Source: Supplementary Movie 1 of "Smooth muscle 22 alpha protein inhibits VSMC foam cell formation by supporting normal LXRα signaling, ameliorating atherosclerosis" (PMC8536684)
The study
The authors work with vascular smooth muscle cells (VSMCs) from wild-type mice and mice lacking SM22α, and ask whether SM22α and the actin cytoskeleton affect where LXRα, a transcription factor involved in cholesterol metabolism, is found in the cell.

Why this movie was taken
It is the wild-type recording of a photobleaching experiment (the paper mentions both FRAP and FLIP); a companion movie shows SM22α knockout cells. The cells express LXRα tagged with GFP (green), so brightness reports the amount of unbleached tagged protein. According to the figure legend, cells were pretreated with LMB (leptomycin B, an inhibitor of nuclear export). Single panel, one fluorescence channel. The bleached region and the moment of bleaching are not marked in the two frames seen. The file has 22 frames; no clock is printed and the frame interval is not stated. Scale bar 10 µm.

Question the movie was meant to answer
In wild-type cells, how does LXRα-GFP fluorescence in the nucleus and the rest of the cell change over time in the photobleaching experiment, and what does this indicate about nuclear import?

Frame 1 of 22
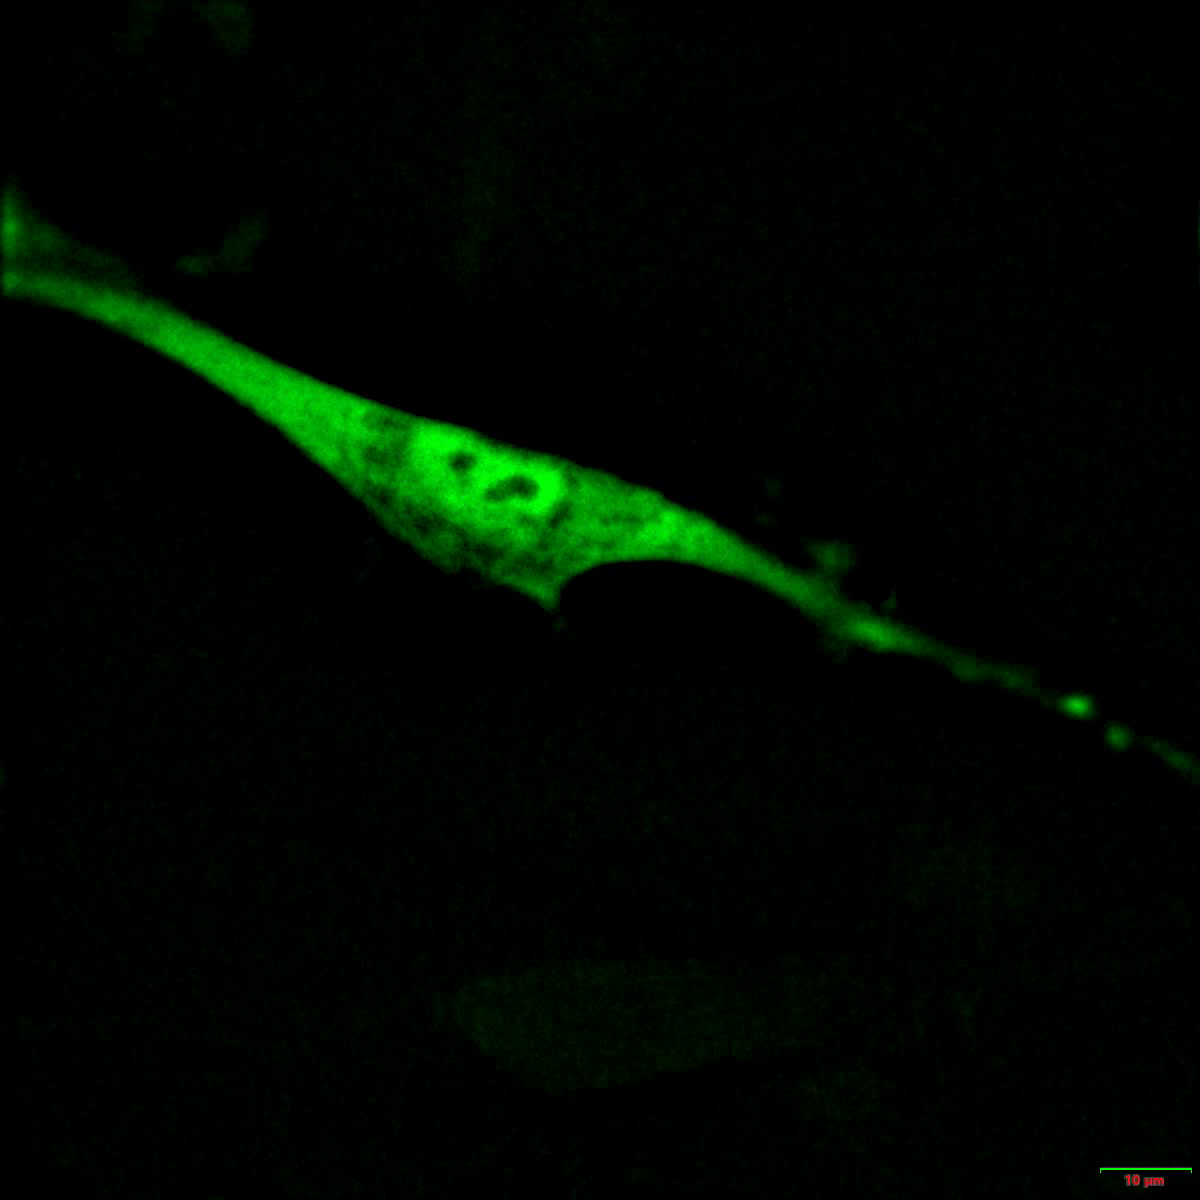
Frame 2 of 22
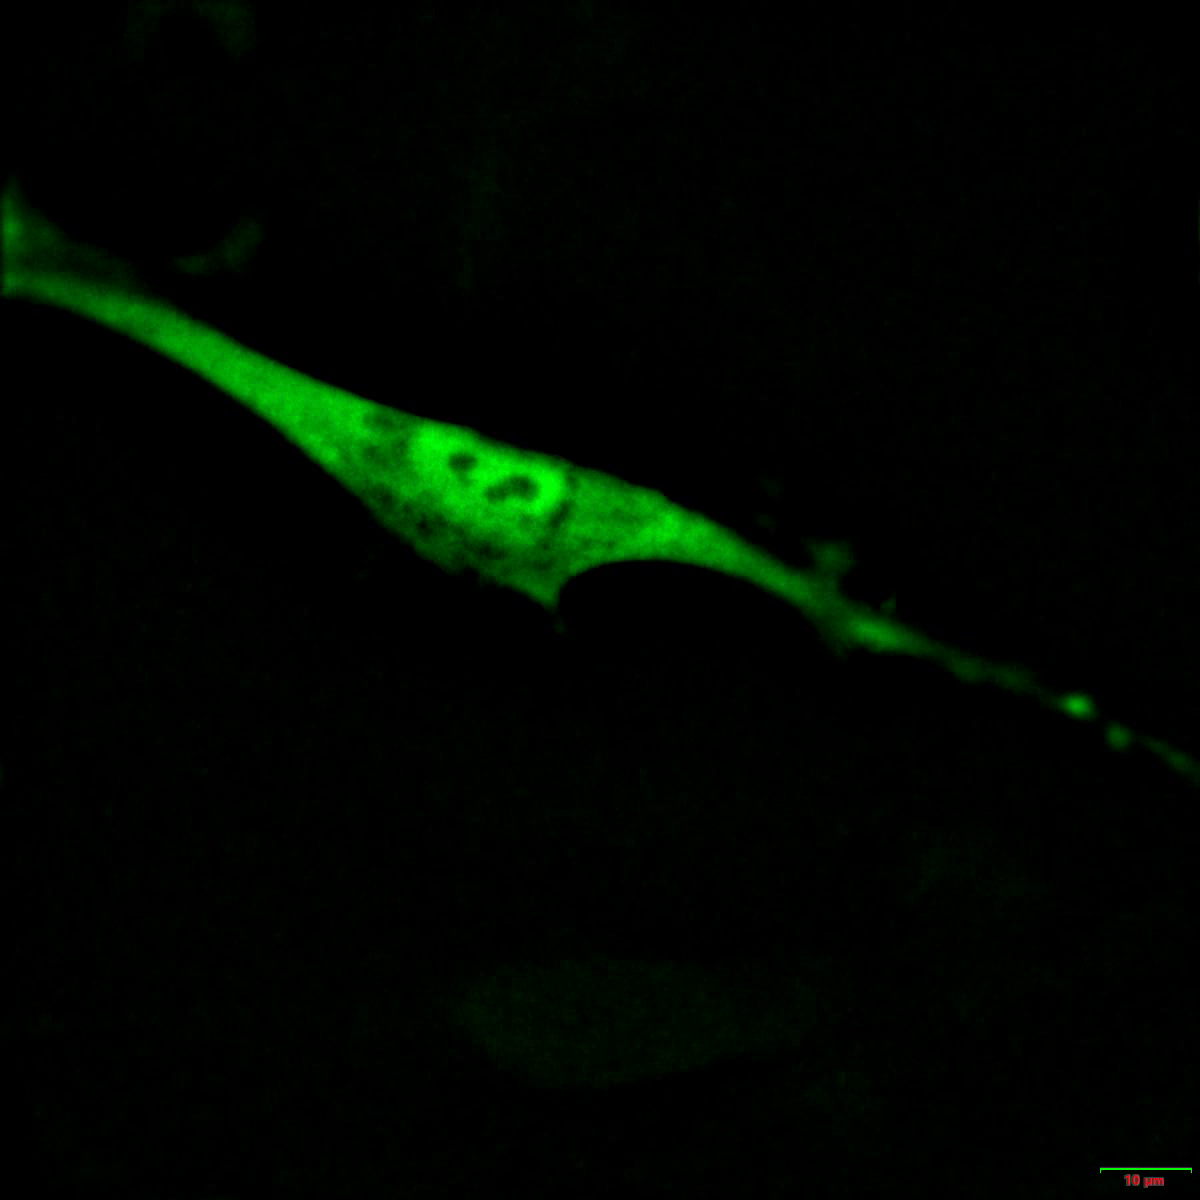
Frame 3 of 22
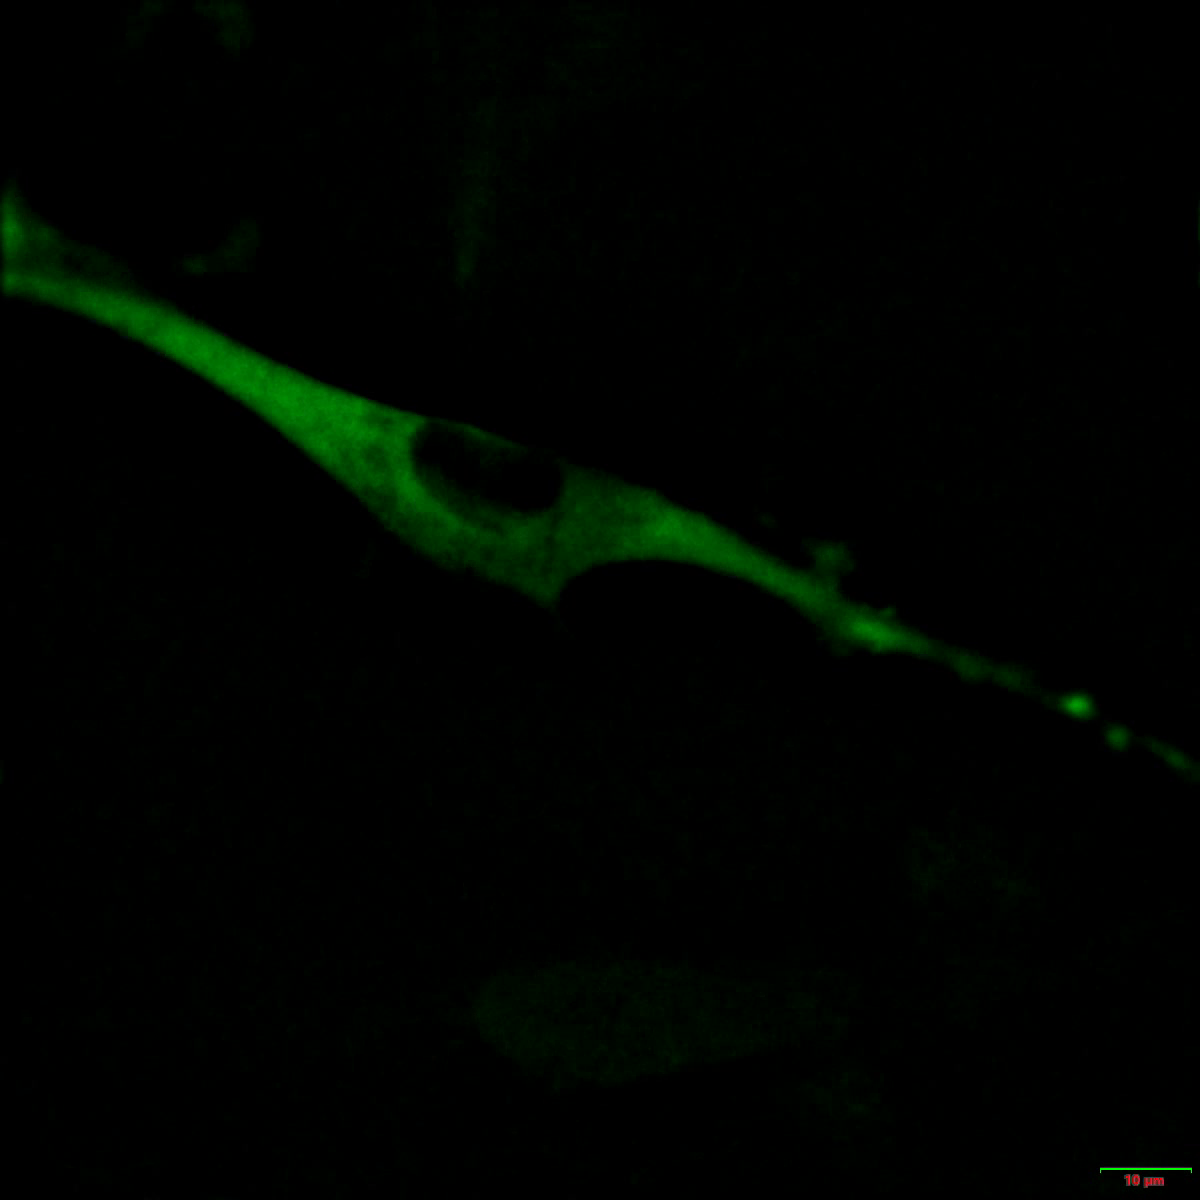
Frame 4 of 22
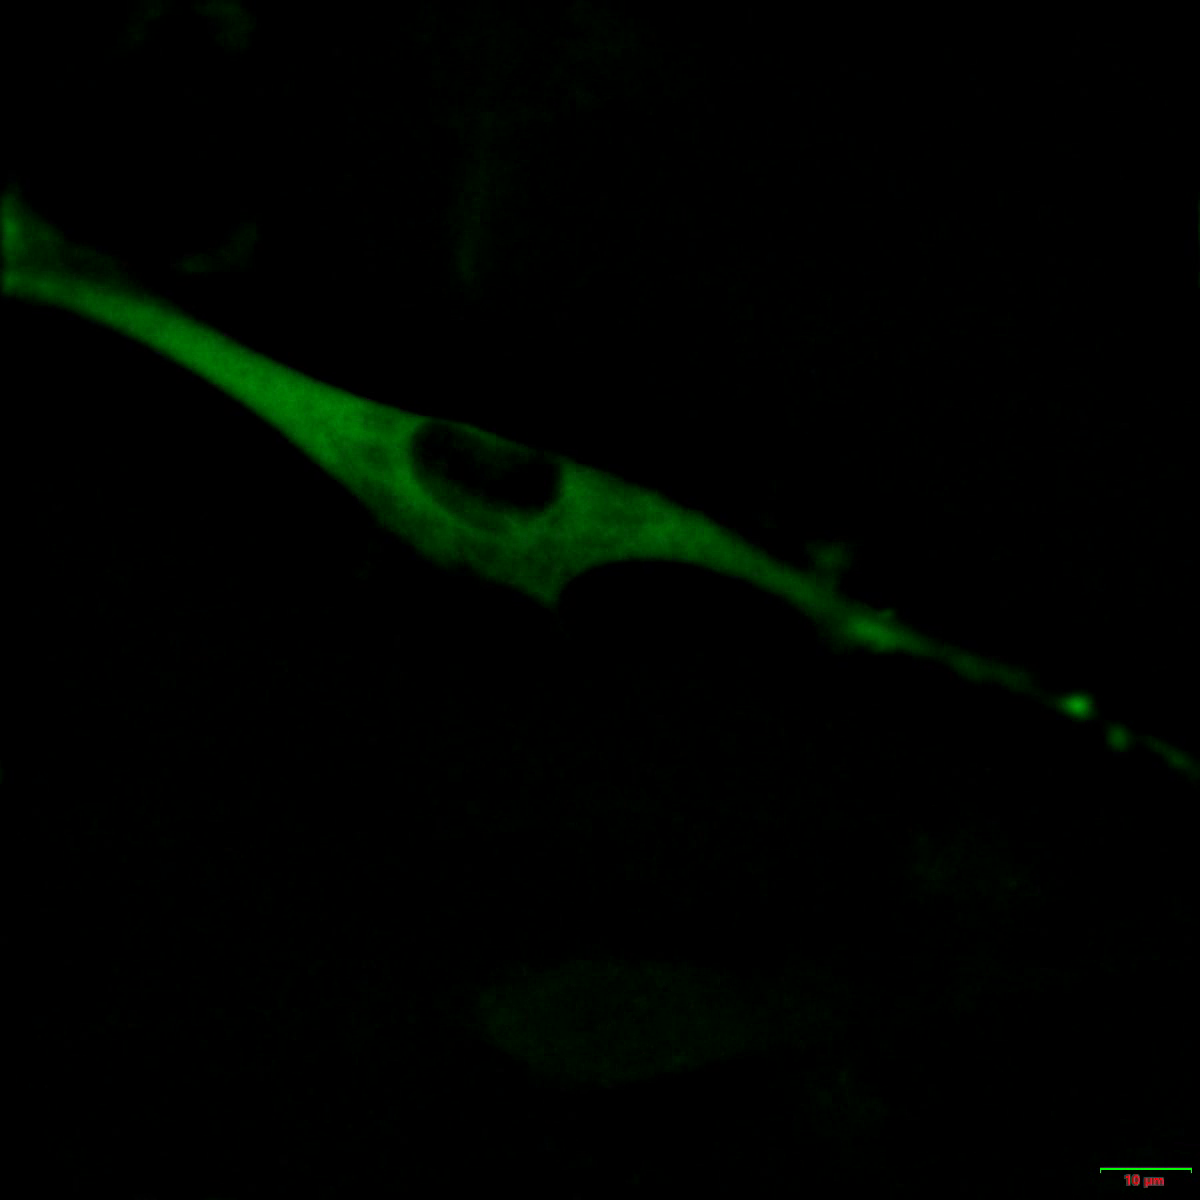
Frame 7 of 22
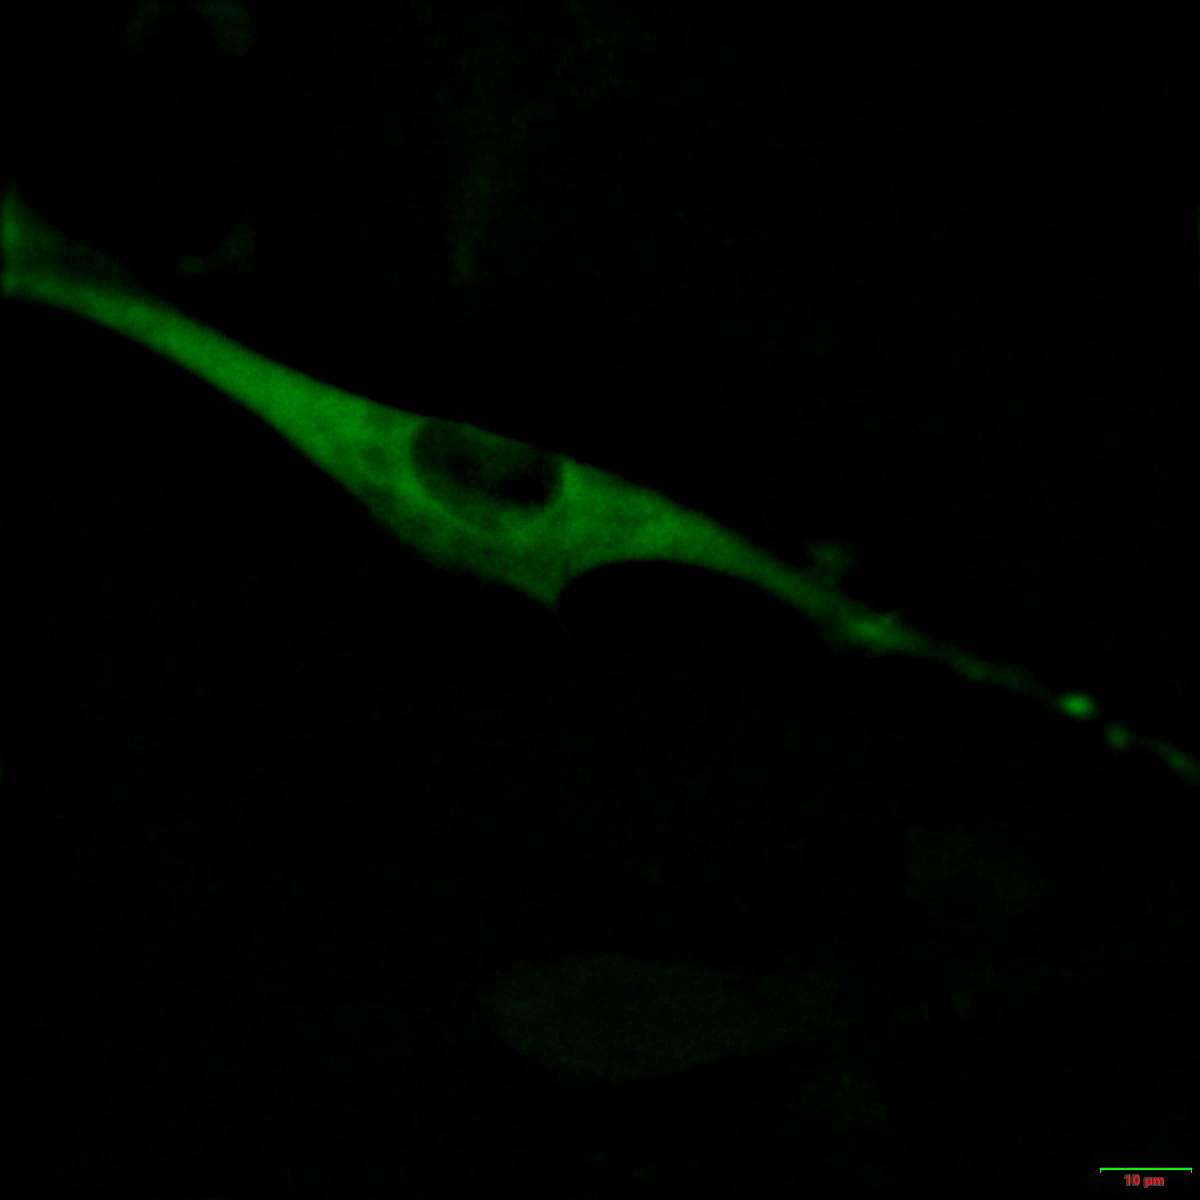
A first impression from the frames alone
The amount of import seen is hard to reconcile with one-way entry into an export-blocked nucleus. In the frames, the nuclear share of cell fluorescence falls from about 22% to 2.5% at the bleach and climbs to about 16% without a plateau, while a large cytoplasmic pool persists. The cell lost about half its fluorescence, so nuclear gain is roughly 7% of the original total. Bleached cytoplasmic molecules should enter too. If they are well mixed, all the LXRα entering would be roughly a tenth of the original total. With no exit, nuclear LXRα would then rise by about half during this short recording. Inference: if import ran at this rate during leptomycin pretreatment, the cytoplasm should already have drained substantially unless pretreatment was brief. Much of the recovery may therefore be exchange through CRM1-independent export or leak, or the drug block may be incomplete. This changes what the curve measures: turnover of a near-steady pool rather than net import.

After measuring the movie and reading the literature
Export-blocked nucleus still seems to exchange LXRα
In one bleached cell, tagged LXRα re-entered the nucleus so fast that a nucleus with no exit should already have collected most of it during a normal-length export-blocking treatment, which suggests, without proving, two-way exchange rather than one-way import.

LXRα is a cholesterol-sensing transcription factor. Here its GFP-tagged form was bleached in the nucleus of one smooth muscle cell said to be treated with leptomycin B, so that recovery should report entry alone. Nobody has watched LXRα leave the nucleus in these files, and the tests that would show it (bleaching only the cytoplasm, a control cargo, a movie without drug, a stated treatment time) are missing.

The observation holds. The nuclear share of fluorescence goes from 18.8% to 1.1% and back to 13.0%; a looser outline gives 22.6, 2.9 and 16.8%, the reader's values. The cell lost half its signal while a neighbour did not dim. With 5 s frames, about 12% of all LXRα entered in 95 s if bleached molecules enter equally. Without exit, half the cytoplasm would empty in 6 to 10 minutes and 4-12% would remain after half an hour; four fifths was still cytoplasmic before the bleach.

Other evidence favours exchange. A model with exit beats one without in 18 of 18 choices of outline, region and start. The nucleus did not detectably gain between the two pre-bleach scans (0.4 ± 1.0%), where one-way entry predicts 3 to 5% if they were 5 s apart. Background choices shift this only to 0.4-1.0%. The paper's WT average (n = 25) levels off near 0.68 by my reading. The single knockout cell also returns to about its own starting ratio, but its file repeats frames.

Other results are less kind. The entry/exit ratio predicted from recovery matches the pre-bleach ratio near the nucleus (1.7-2.4 against 1.8-1.9). It overshoots with wider cytoplasm in 12 of 12 fits, by up to 1.9-fold. The whole-cell fit levels off at 23.7%, above the starting share. Some net import is therefore possible. A limited mobile cytoplasmic pool would bend the curve just as well; what counts against it is that it should already have drained. This cell also recovers more slowly than the published average.

I put exchange at about 70%. Its route is untested: weak drug action at 5 nM, CRM1-independent export, leak and a GFP fragment all remain. The paper plots the curve as import complete within 2 min and, in the passages read, does not discuss exit under the drug. Figure 4a and supplementary figures 4-6 show no export-block control. Reading nuclear photobleaching as two-way exchange is established for YAP1 and CapG; only its application to LXRα is left as new.

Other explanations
1. One-way import with very brief LMB, or net accumulation under way (about 12%). For: time not stated; fitted steady ratios mostly exceed the pre-bleach ratio. Against: LMB would have had to act only 2-3 min before; flat pre-bleach scans.
2. Limited import-competent cytoplasmic pool, the rest held by G-actin, without exit (about 12%). For: the paper's retention model; it fits the curvature equally well. Against: that pool should have drained during pretreatment and should also have raised the pre-bleach nucleus. Distal cytoplasm falls 55 -> 37 during recovery, so much of it is mobile.
3. Artefact of single-plane, 8-bit clipped imaging (about 6%). Out-of-focus cytoplasm could alter the shares; it would hardly produce the steady 95 s rise.
Routes within exchange, not separable: incomplete LMB action (5 nM, no control described), CRM1-independent export, passive leak, cleaved GFP. Free GFP alone is unlikely: nucleoplasm was 2.4x cytoplasm before bleaching.
GFP dark-state recovery: total rises about 5-8% just after frame 4, so minor at most. Display or laser change: rejected by the neighbour. Cytoplasmic bleach gradient: ring refills 53 -> 69-73 in 10-20 s and is used as the model input.

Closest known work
Nearest opened: PMC6035388 (passages), YAP1 in fibroblasts, FRAP/FLIP with models that separate import and export rates; export is actin-sensitive and XPO1-dependent. Same: nuclear photobleaching treated as two-way exchange of an actin-sensitive regulator. Differs: not LXRα, and no claim of exit under LMB.
PMC11455965 (passages): CapG-GFP nuclear FRAP; faster recovery without a changed distribution read as import and export rising together. Same principle, other protein.
PMC4963197 (passages): MRTF-A, CRM1-dependent, LMB-sensitive export, 50 nM LMB. A contrast with 5 nM here.
PMC8313864 (search opening only): optogenetic YAP1/TAZ entry and exit rates.
LXR/receptor export searches found no LXRα measurement in the open set. What is left as new: only the application to LXRα-GFP under LMB, from one cell. CRM1-independent export of some receptors is my general knowledge, not verified here.

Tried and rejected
Inverted masks discarded. Display or laser change and near-identical WT frames: not found. Strict no exit: worse in 18 of 18 fits. Strict return to the pre-bleach whole-cell share: also worse than a free plateau. Exact agreement of fitted and pre-bleach ratios: withdrawn as a general claim, holds only for the near ring. KO rates: not used. The KO cell recovers more fully than the published KO mean, but one cell with repeated frames cannot challenge n = 25.

